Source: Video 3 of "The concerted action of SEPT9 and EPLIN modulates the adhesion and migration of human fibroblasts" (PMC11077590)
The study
The authors study SEPT9, a subunit of the septin cytoskeleton, and its binding partner EPLIN, an actin-bundling protein. They raise or lower the level of each protein in cultured human fibroblasts and test what this does to adhesion, migration and actin-based structures.

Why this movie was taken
It is one of three live actin movies used to follow cell protrusions over time; the others show wild-type cells and cells overexpressing EPLIN without its SEPT9-binding LIM domain. Here, immortalised 1306 human dermal fibroblasts were transfected with siRNA against EPLIN to knock it down. Actin is labelled with the live dye SiR-actin (100 nM, added 15 h before microscopy), shown in gray; nothing else is labelled. Single panel, spinning-disk confocal microscope. The printed clock runs from 00:00 to 12:22 h over 100 frames, about 7.5 min apart. The length of the scale bar is not stated for this movie.

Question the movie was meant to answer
In cells depleted of EPLIN, where and when do actin-containing protrusions (lamellipodia) form and how are they arranged as the cell moves?

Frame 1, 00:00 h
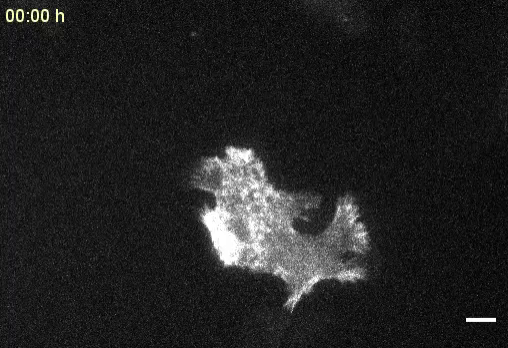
This fibroblast moves by building and pulling on actin. At a protruding edge, Arp2/3 normally nucleates a branched actin network whose polymerisation pushes the membrane out as a lamellipodium. Adhesions anchor the network, and myosin-loaded bundles pull the body along and retract the rear. Persistent migration depends on one front winning over the others. In other work, EPLIN bundles and stabilises filaments and restrains Arp2/3 branching, and its LIM domain binds SEPT9. Its knockdown therefore tests whether, without that brake and crosslinker, protrusions become more numerous, or lose their spatial order. SiR-actin binds filaments, so its signal reports F-actin, though not whether an edge is advancing.

At the start, the cell is spread but has no single front. F-actin is concentrated at several separate edges: a very dense broad patch along one flank, a smaller patch on a neighbouring lobe, and a ribbed fan at the opposite end. The dense patch is probably a ruffle or folded lamellipodium, but a thick or contracting edge would look similar. Between lobes the margin curves inward, suggesting tension between adhesion sites, and one tapered process may be a retraction tail. The interior is mottled, without obvious long stress fibres, although the noise could hide thin ones. Direction of travel cannot yet be told.

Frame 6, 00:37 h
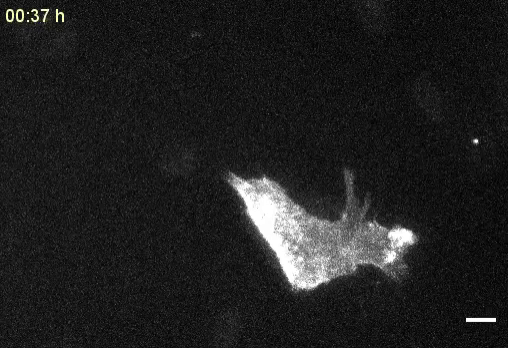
The cell resolves its competing edges into a front and a rear, but first it pulls itself in two. Until 00:22 it protrudes at both ends: the former fan gains about three quarters of a scale bar, and the far corner of the opposite lobes reaches outward almost as far. The flank between them straightens into a smooth, F-actin-rich margin and draws inward. Myosin-driven contraction of peripheral actin bundles probably pulls this margin taut, so the dense patch I first read as a ruffle now fits a contracting edge better. From 00:30 the lobes withdraw, ragged, and by 00:37 they have collapsed into one pointed process, while the tapered process at the other corner is absorbed, as if adhesions there had released. Polarity is therefore settled by one end losing its hold while the other keeps advancing.

The front is less orderly. Two protrusions merge around a closing gap, and F-actin concentrates at the advancing tip. A ribbed side lobe swells by 00:30 and within one frame shrinks to thin spikes, probably retraction fibres left where the membrane withdrew. Protrusion is therefore directed but still branches sideways. Whether EPLIN loss causes this instability cannot be judged without the wild-type cell.

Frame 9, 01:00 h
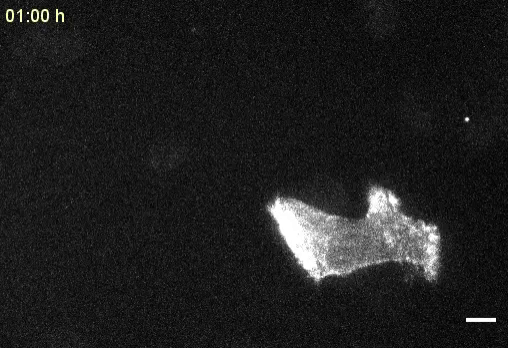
The cell moves forward by stick and release. Until 00:45 the pointed rear process thins and lengthens by about 0.4 of a scale bar while the front edges ahead, which should raise tension along the body. By 00:52 the process has snapped in by more than a scale-bar length. Its adhesions have probably failed under myosin pull, leaving a shorter rear margin with F-actin packed in a broad dense band. The margin keeps drawing forward to 01:00, supporting the contracting-rear reading. A thin F-actin rim lines one concave flank, probably a tensed bundle between rear and front anchorages.

The front changes from a ragged tip to a blunt, F-actin-rich edge: it widens sideways by 00:52, then advances again. The side spikes vanish by 00:45, as retraction fibres would. Just forward of them, a small bump persists, then grows by 01:00 into a dense lobe. Lateral protrusion has therefore restarted beside an established front, probably from renewed local branched assembly, although whether lost EPLIN restraint permits this remains a guess.

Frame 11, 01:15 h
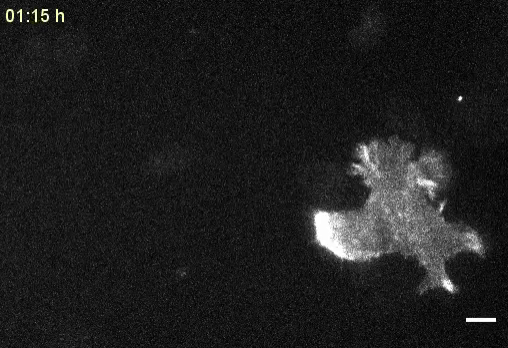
The fibroblast loses its single front and becomes multipolar. The lateral lobe advances about a scale-bar length by 01:07, then roughly half that by 01:15 as it broadens into a ribbed fan with a second rounded lobe beside it. Its F-actin thins from a dense clump to a dimmer sheet, as expected if a compact ruffle flattens into a lamellipodium. The short, intense bars along its margins are probably bundled ribs or folds. A faint flap on its rearward side appears only at 01:07, so not every protrusion lasts.

The former front has split by 01:07. One prong keeps extending while the other stalls, and the edge between them lags, probably held by tension between F-actin-rich, anchored tips. The rear still draws in, faster before 01:07, and its dense band rounds. Contraction therefore remains polarised while protrusion does not. Local branched assembly at several sites could explain this, and weaker restraint after EPLIN loss is plausible but untested here.

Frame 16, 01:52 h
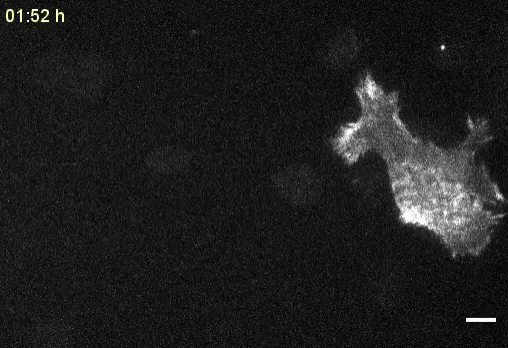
The fibroblast repeatedly splits and refills its protrusions, and ends up pulled between two spreading domains. By 01:22 the lateral fan breaks into narrow prongs. By 01:30 F-actin-rich tips, joined by a thin arc of lamella, bridge most of the gaps, while one isolated prong thins and is gone by 01:37. New branched assembly from anchored tips probably fills such gaps, although sideways spreading of neighbouring sheets would look similar.

The former front behaves similarly: one prong collapses to a spike, the other broadens, merges with its neighbours and reaches the field edge by 01:45. The lateral lobe then extends on a neck and forks, as the margin between the domains turns concave, probably under tension.

The rear draws in nearly three scale bars in total, and its dense band shrinks, as expected if contractile F-actin disassembles or redistributes. The brighter mottled body could reflect that, or simply a shift in focal plane. Protrusion remains plural, but a role for EPLIN loss is still unproven.

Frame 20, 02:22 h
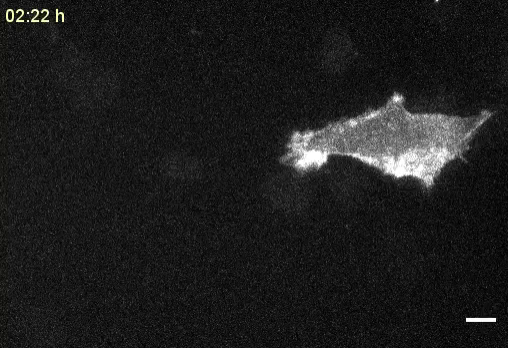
The fibroblast repolarises: the lateral lobe takes over as the front and the former front becomes a tail. Between 01:52 and 02:00 the former front's lower prongs withdraw and the body shortens sharply, probably because adhesions fail there under myosin pull. One remaining lobe on that side briefly broadens to 02:07. By 02:15 it is reduced to F-actin-rich clumps on a narrowing extension, then to a tapered process edged by a thin, probably tensed bundle.

The lateral fork also resolves. One prong becomes a compact F-actin cap, then advances about 1.7 scale bars overall, fastest from 02:00 to 02:07. The other shrinks to spikes, then a short stub persists at a corner between concave edges, probably an anchorage.

The old rear keeps drawing inward, leaving fine retraction fibres. Its F-actin band brightens and broadens again, so the shrinkage I linked to disassembly was temporary. Competing fronts can thus yield one winner, though not a lasting one; EPLIN's part remains untested.

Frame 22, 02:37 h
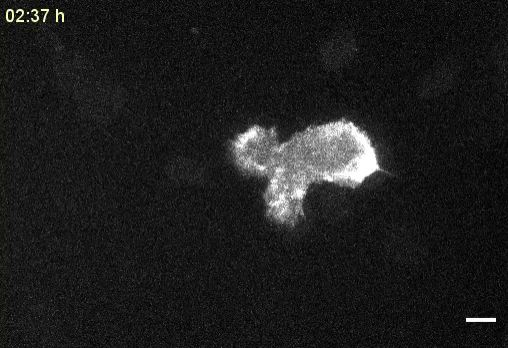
The fibroblast lets go of its tail, then surges forward on two fronts. The tapered tail retracts about two scale bars by 02:30, and the corner stub is lost, as if adhesions at both failed under myosin pull; the leading end gains little in that time. By 02:37 the forward edge has advanced about 1.5 scale bars and a side lobe about one, while the rear draws in nearly two more. In other fibroblasts, tail release promotes spreading at the front, probably by lowering tension and freeing membrane; the order here fits, but does not prove it.

The compact F-actin cap has divided by 02:30, and its halves become a rim-bright rounded lobe and a mottled, probably ruffling lobe nearly at right angles to it. The single winning front was therefore brief. Meanwhile the old rear band joins the new rear in a dense crescent trailing a fine retraction fibre, so contraction has reoriented behind the new direction. EPLIN's contribution still needs the wild-type comparison.

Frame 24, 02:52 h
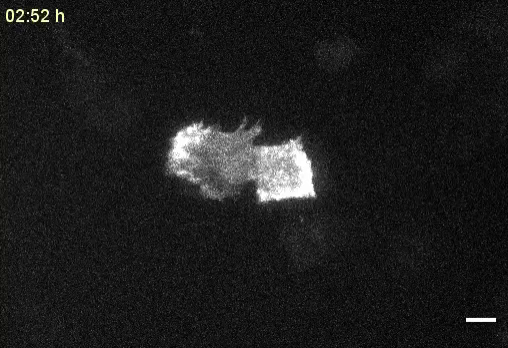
The fibroblast regains one front by spreading one lobe and dismantling its rival. By 02:45 the rim-bright lobe has advanced about 1.3 scale bars and fanned into a dim sheet with an F-actin-rich, broken rim, as expected if branched assembly at the edge extends a flat lamellipodium. The side lobe broadens too, but into a ribbed sheet split into prongs. By 02:52 it has withdrawn about one scale bar, leaving a straight, dense margin, probably a bundle pulled taut by myosin after the adhesions failed.

The rear keeps pace, drawing in about one scale bar per frame, and the body compacts into a bright, angular block behind the dimmer lamella. That brightness fits concentrated contractile F-actin, though a thicker cell body would look similar. Fine spikes on the flank probably mark lingering anchorages. Front advance slows to about 0.8 scale bar after 02:45, and its edge remains clumped and ragged, so polarity is restored without a smooth front.

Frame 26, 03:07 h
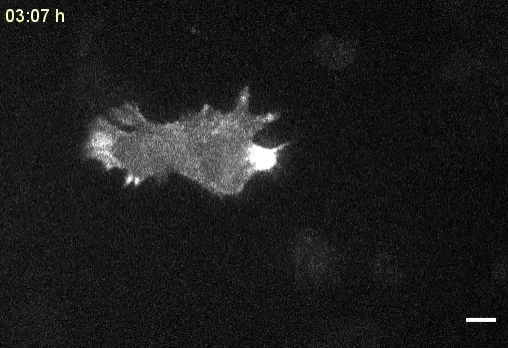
The fibroblast runs forward faster than its rear follows, so it stretches. The front gains about 1.3 scale bars in each frame interval, while the rear draws in only about 0.6 to 0.7, with a thin process still attached behind it. The dense angular body shrinks to a compact rear knob as a dim, broad lamella takes its place. Adhesion probably lets the sheet flatten while myosin gathers remaining F-actin into the tail, although a thick, rounded tail would also look bright. One rounded flank lobe barely moves, probably an anchorage.

The dense crescent at the front at 03:00 breaks up by 03:07 into an F-actin-rich tip and a dimmer side flap across a cleft. One cluster of flank spikes mostly disappears by then. The other widens into a sheet, then narrows into two prongs, one about a scale bar farther out. I called these spikes lingering anchorages, but their outward growth makes them protrusions. The front leads without suppressing protrusion elsewhere; EPLIN's role remains untested.

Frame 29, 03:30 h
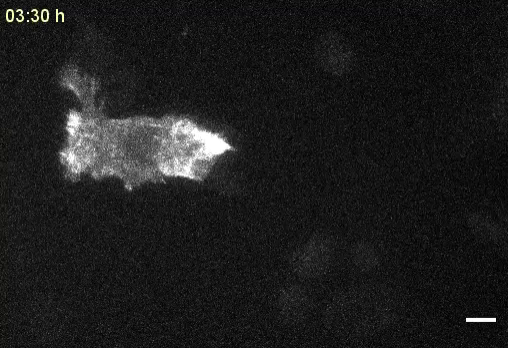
The fibroblast now catches up with itself: its front slows while its rear lets go, so the stretched body shortens. The front gains about half a scale bar by 03:15 and little afterward. It closes its cleft and becomes a blunt edge with a dense F-actin band, as expected if the network ruffles or stacks up rather than extending. The rear gains about 1.5 scale bars, in two steps separated by a near-pause. During the pause the rear flank lobe is held as a sharp corner, its concave edge lined by a brightening bundle. By 03:30 that corner has jumped forward and the opposite prongs are gone, supporting my reading of the lobe as an anchorage that fails under myosin pull. The rear knob becomes a wedge with F-actin arms reaching into the body.

A small spike on the front flank stays in place while the cell moves past, so it is probably adherent. At the opposite front corner a dim, forked lobe shoots out nearly a scale bar sideways after 03:22. Slowing at the front thus coincides with renewed lateral branching, though EPLIN's role remains untested.

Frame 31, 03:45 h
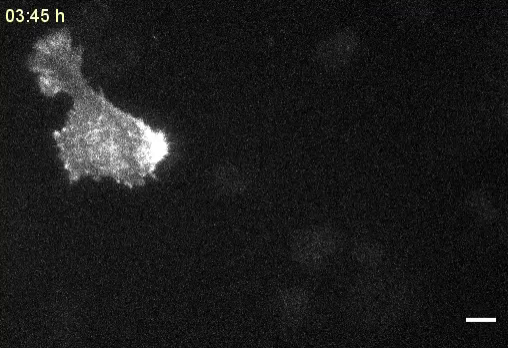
The fibroblast turns: the forked side lobe becomes its leading protrusion while the former front stalls. The lobe advances about 0.75 of a scale bar in each frame interval, broadening into a dim sheet. A short F-actin-rich prong beside its cleft is joined to the sheet by 03:45, probably as branched assembly fills the gap. The lobe's base also thickens, so the body begins to feed into it.

The old front barely advances. Its dense F-actin band is gone by 03:37, leaving fine spikes and then small dense points on a ragged margin, as expected if the network disassembles but adhesions persist. Loss of folds or a focal shift could also dim it.

The rear speeds up, gaining about 0.9 and then 1.2 scale bars, and its pointed wedge rounds into a compact cap, probably by myosin contraction after detachment. A branch has thus redirected this cell's migration, but EPLIN's role remains untested.

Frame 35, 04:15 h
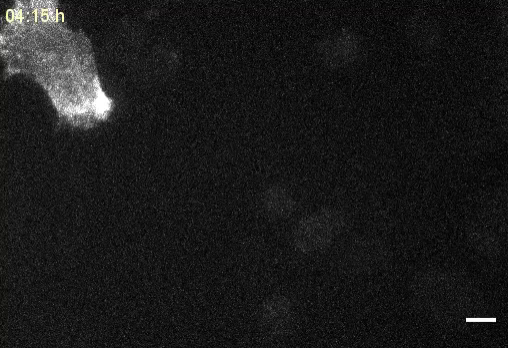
The fibroblast completes its turn: the side branch becomes the main body, and the old front becomes part of the new rear. By 03:52 the narrow neck widens as spiky protrusions emerge along its flank. By 04:00 they have become a broad, dim lamella, probably as branched assembly fills between the spikes. By 04:07 its sides are smooth and taut, while F-actin clumps and folds mark the leading lobe. That lobe then runs out of the field, so its speed can no longer be read.

The rear advances in steps. Its dense cap gains about half a scale bar, nearly pauses until 04:00, then gains about 0.8 and 1. The old front's lower corner stays nearly fixed until 04:07, narrowing to a faint point, then withdraws about 1.5 scale bars by 04:15. This fits an anchorage failing under myosin pull. A dense transverse F-actin band now joins the cap, with a dim fringe behind it, suggesting contraction has reorganised across the new rear. EPLIN's role remains untested.

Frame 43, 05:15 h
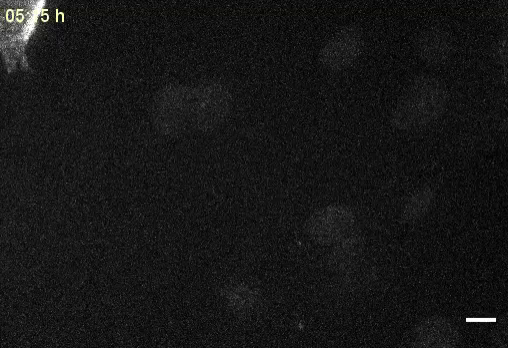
The fibroblast keeps drawing its rear forward, but only the rear can be followed because its leading lobe is outside the field. By 04:22 the rear tip gains only about half a scale bar. Its transverse F-actin band gives way to a dense, straight strip along the outer flank, as if contractile bundles realign with the pull. The tip then advances nearly two scale bars by 04:37 and slows from 04:45, repeating the stick-and-release cycle. Adhesion failure under myosin pull would explain the jump.

From 04:45 the rear divides its behaviour. A spiky patch on the lower margin stays almost fixed, while after 04:52 the dense outer corner gives way and withdraws, leaving a slanted, ragged edge at 05:07 that is smooth and intensely F-actin-rich by 05:15. The patch narrows to two dim prongs, probably lingering anchorages drawn into a tail; slight outward growth around 04:52 leaves weak local protrusion possible. Nothing here tells whether EPLIN loss alters the front.

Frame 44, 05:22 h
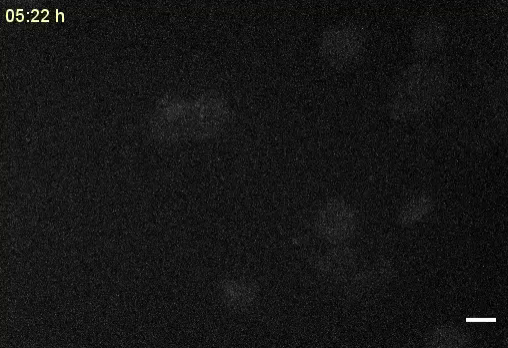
The fibroblast's rear releases and leaves the field, ending the view of its migration for now. At 05:15 two dim prongs still trailed behind the F-actin-rich margin; one frame later no part of the cell remains. To disappear, the prongs must have moved at least about a scale bar sideways, or over two along the cell's other possible exit, after holding nearly still since 04:45. That abruptness fits another stick-and-release step, with adhesions failing under myosin pull, and favours reading the prongs as lingering anchorages rather than growing protrusions. The release itself fell between frames, so detachment is inferred, and the prongs could also have lost their F-actin first.

The faint, edgeless patches elsewhere stay in place, so the field itself did not jump. They could be out-of-focus or weakly labelled cells, or debris; their slight change in contrast is close to noise and shows no protrusion. This frame therefore says nothing further about EPLIN loss.

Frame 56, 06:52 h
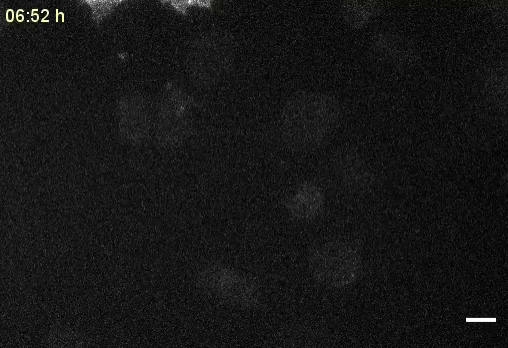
A strongly F-actin-labelled fibroblast comes back at the same field corner only one frame after the last one left, and holds an arc of margin between two anchorages before letting one go. A sliver shows at 05:30 where the departed rear had last been, so this is probably the same cell, its body having stayed just outside; a neighbour cannot be excluded. By 05:52 it shows a concave margin with an F-actin-rich lobe at one end. To 06:22 the arc keeps a bright rim, probably a tensed bundle. In the single interval to 06:30 the arc withdraws from the field while the lobe reaches in to just over a scale bar, as expected if the other anchorage failed under myosin pull.

The lobe narrows to a point by 06:37 and shortens by 06:52. A second lobe, first glimpsed at 06:45, now lies nearly three scale bars farther along. Branched assembly at separate sites probably drives this, but sideways movement of the hidden body could also bring a lobe into view. The faint patches drift in different directions over this longer interval and change shape. That argues against fixed debris and for weakly labelled or out-of-focus cells, probably their central regions. They show no protrusive edge. EPLIN's role remains untested.

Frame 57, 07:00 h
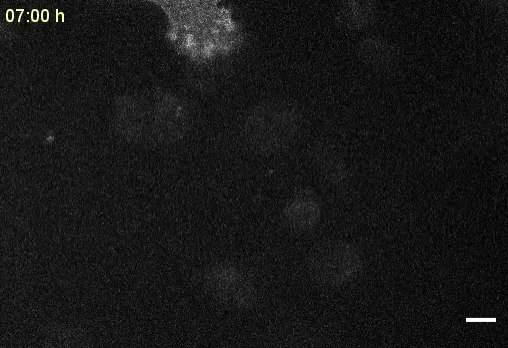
The fibroblast re-entering the field resolves its two small lobes into one broad protrusion. The farther lobe surges inward by about 1.7 scale bars in a single frame interval, as fast as the quickest advances seen earlier, and widens to roughly three scale bars. The first lobe withdraws out of view over the same interval. The survivor carries F-actin clumps along its blunt tip and a serrated outer flank, as expected if branched assembly pushes the edge while parts of it ruffle or fold back. The opposite flank is smooth and concave, probably a margin under tension where the first lobe's adhesions let go. Forward movement of the whole body could also contribute, since the rest of the cell lies outside the field.

The lobe now overlaps one faint patch, leaving only a dim haze ahead of its tip, so that patch may lie in another focal plane or belong to a very thin, weakly labelled cell. Other patches shift unequally, which excludes a uniform field jump. EPLIN's role remains untested.

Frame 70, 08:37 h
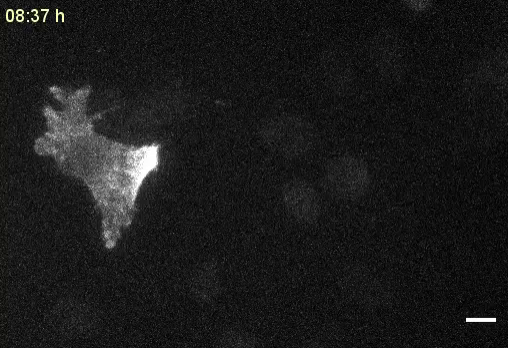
The fibroblast crosses back into view whole and then turns, as one side branch of its split front outlasts the other. The lobe advances almost three scale bars by 07:15 and the rear follows into view by 07:30, confirming that whole-body movement contributed to its entry. A slit opens in the lamella at 07:15 and widens by 07:30 between two domains joined by an F-actin-rich arc, probably because tension opens it. By 07:37 it has closed behind an F-actin-clumped front, so lamella fills the gap within one interval.

By 07:45 the front is divided, with a small lobe on a thin neck and a pronged corner opposite. By 08:07 that lobe has fanned out, while its rival is a thin stalk with an F-actin-rich tip; a bundle lines the concave margin between them. The stalk is gone by 08:22, probably after adhesion failure under myosin pull. The dense rear cap, slow since 07:45, then moves about two scale bars by 08:37. The winning front again breaks into prongs, and a flank lobe grows into a long process. Polarised contraction thus coexists with recurrent splitting; EPLIN's role remains untested.

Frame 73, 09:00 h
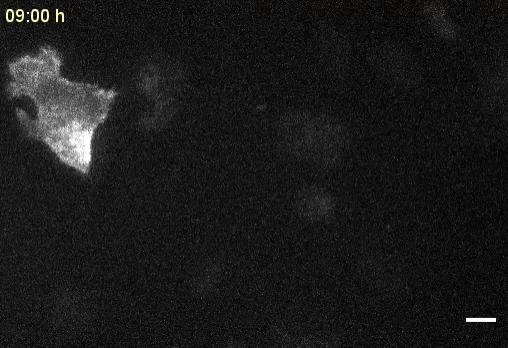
The fibroblast demotes its flank process to a tail and reorganises behind the ragged front. By 08:45 the dense rear cap has pulled in by about 1.5 scale bars to lie against the flank, while the process I described as growing dims, tapers and sprouts a side spike. It then withdraws well over a scale bar by 08:52 and about one more by 09:00, when F-actin fills a pointed rear. Staggered adhesion failure under myosin pull probably released the old rear before the process.

The front gains steadily, roughly 0.5 to 0.8 of a scale bar per frame interval. Its prongs join into a broad edge with F-actin clumps by 08:45, but by 08:52 a deep cleft isolates a side lobe. The front lobe then spreads around this cleft, nearly enclosing it by 09:00 as the side lobe thins. A separate lobe on the opposite flank sharpens into an F-actin-rich corner, so lateral protrusion continues as the rear consolidates. EPLIN's role remains untested.

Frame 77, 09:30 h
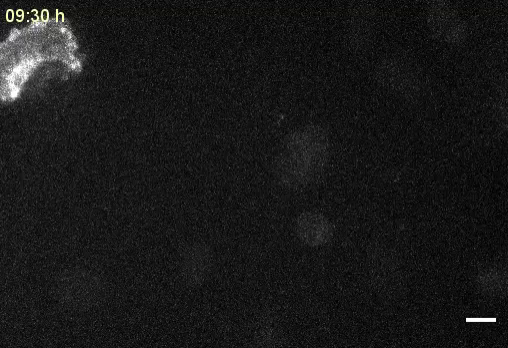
The fibroblast gathers up its rear, then spreads that contractile F-actin into an arc behind a broad, ragged protruding margin. By 09:07 the pointed rear has jumped about 1.6 scale bars into a compact, dense cap, while the opposite flank corner withdraws and the thin side lobe vanishes. The cleft I described as nearly enclosed has therefore opened out. Adhesion failure under myosin pull fits this jump. The rear then gains about 0.9 of a scale bar by 09:15, slowing to about 0.5 by 09:30.

A notch at the front appears at 09:07 and deepens by 09:15. It is shallower at 09:22 and gone by 09:30, probably filled by branched assembly. At 09:22 the flank has sent a prong rearward; it shortens by 09:30, leaving an anchored-looking corner. The cap spreads into a bright band along the concave rear edge, as expected if bundles align with tension between corners. Dim haze inside the concavity could be thin lamella or an out-of-focus neighbour. Part of the cell lies outside the field, so its full front cannot be judged.

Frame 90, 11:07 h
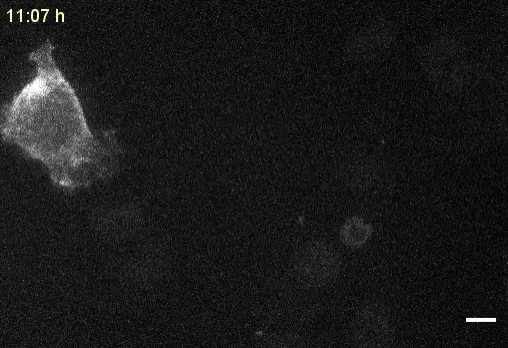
The fibroblast reverses, rebuilding its front on the side that had been its concave rear. That concavity persists to 09:45. By 10:00 an F-actin-rich lobe nearly encloses it, and by 10:15 the cell is compact and rimmed with F-actin, without a dominant front. By 10:37 the future rear has drawn in about 0.8 of a scale bar; its tip then holds as the opposite edge advances, gaining about 1.3 scale bars from 10:52 to 11:07. Taut flanks, a forked tail and a dim lamella now mark the new polarity, with dense F-actin at the tail's base, probably myosin-loaded.

A gap, probably the enclosed concavity, stays visible from 10:15 on. It lies at the flank to 10:22 and toward the new rear from 10:30, between the dense band and a thin outer arc. Only a remnant is left at 11:00, when the tail appears, and none at 11:07, so arc and gap probably collapse into the tail.

Two small rounded bodies lie beside the cell, one from 09:52 and both by 10:00. A similar faint pair was beside it before 09:22, which favours weakly labelled cells over shed fragments. Another faint patch now has a ring-like rim, favouring a small rounded cell over my earlier reading of a spread cell's central region. EPLIN's role remains untested.

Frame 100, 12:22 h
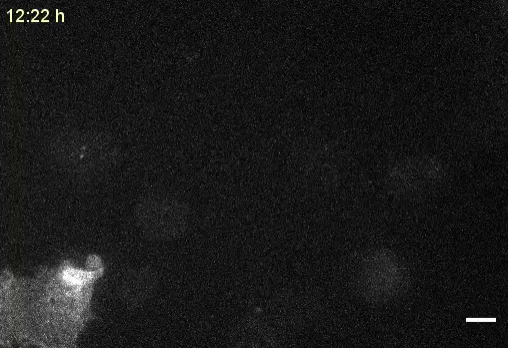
The fibroblast keeps its new direction but first passes through a three-cornered state. By 11:22 the forked tail is gone; a flank corner becomes the trailing process, while the side fan narrows into a spike that holds to 11:30. By 11:37 that spike is lost and a shorter one juts from the flank nearer the front. By 11:45 this spike and the trailing process are lost too, probably as adhesions fail under myosin pull, leaving a single column. The F-actin-clumped front advances steadily, about 0.9 of a scale bar per frame interval, then leaves the field.

The rear gains similarly from 11:45 to 12:07, and F-actin condenses there into an intense cap, consistent with contraction. It then slows, dims and carries a rounded, rim-bright bulge, perhaps a pressure-driven bleb or folded membrane. Meanwhile a rounded side lobe broadens into a wide lamella by 12:07, with fine spikes near its base: lateral protrusion restarts yet again.

The ringed faint body loses its rim, so focus may have shaped that appearance. Across the movie, protrusions form at several sites and fronts are repeatedly replaced, but only wild-type comparison can attribute this to EPLIN loss.

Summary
This fibroblast moves by coupling actin assembly at protruding edges to contraction and adhesion release at the rear. Arp2/3-driven branching and myosin pull are known from other work and were not labelled here. At 00:00 F-actin is concentrated at several competing edges. Both ends protrude until 00:22, and a front and rear form by 00:37, but a lateral lobe starts growing at 01:00 and replaces the old front by 02:22. A tail release by 02:30 precedes a two-front surge. The cell then regains one front (02:52) and stretches (03:07). From 03:30 to 04:15 it turns by following a new side branch.

The cell leaves the field by 05:22. A strongly labelled cell, probably the same one, shows at the same corner from 05:30 and crosses back into view from 07:00. Its front splits (07:45–08:07) and one branch wins by 08:22, its polarity reverses (10:00–11:07), and its leading edge leaves the field before 12:22. Throughout, the rear advances in jumps, often with dense F-actin, while protrusion remains plural and changeable.

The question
The movie answers partly. Protrusions arise at front and flanks, often several at once: separate F-actin-rich edges at 00:00, lateral lobe at 01:07–01:15, side branch at 03:30–03:45, split front at 07:45 and side lamella at 12:07. They begin as lobes or prongs, then fan out, merge across gaps or withdraw within one or a few frames. A single front does form (02:52–03:07, 11:07), so polarity is not abolished, but it is repeatedly challenged or replaced.

Fibroblasts in general make transient front protrusions and abrupt rear retractions (PMC10881163), so neither alone points to EPLIN loss. In the paper's wild-type movie the cell also sends out three or more processes at once (about 03:45), then settles into an elongated form. What differs is pace: per frame interval the wild-type cell newly covers about 8% of its area (03:22–05:37), this cell about 14–24% in its two fully visible stretches, and a cell expressing EPLIN without its LIM domain about 16%. The body of this cell also moves roughly four times faster than the wild-type one, if the scale bars match. Faster turnover and repeated front replacement are thus candidate effects of EPLIN loss. With one cell per condition, contact with a neighbour early in the wild-type movie, different display settings and knockdown not shown in this cell, they are not established.

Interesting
1. Gaps between prongs or within lamella close behind F-actin-rich tips or arcs (01:30, 03:45, 07:37, 09:30). Anchored tips could template lamella. Closure is fairly certain, the mechanism is not. Image a membrane marker with Arp2/3 and paxillin, and acutely inhibit Arp2/3 with CK-666.

2. Tail retraction came before a forward surge (02:22–02:37), whereas at 03:15–03:30 the rear caught up while the front stalled. Release may promote protrusion only in some polarity states. Confidence is low with so few events. Correlate front and rear speeds across many cells, and sever tails by laser while reporting membrane tension.

3. Faint bodies change position and shape near the bright cell (07:00, 10:00, 12:22). Similar faint patches appear in the wild-type movie and in the one with EPLIN lacking its LIM domain, so they are not particular to knockdown. If they are cells, differences in F-actin, dye uptake or focal height could make the bright cell unrepresentative. That they are not fixed debris is fairly likely, the cause is unknown. Take z-stacks with a membrane dye, then stain the same cells for EPLIN and phalloidin.

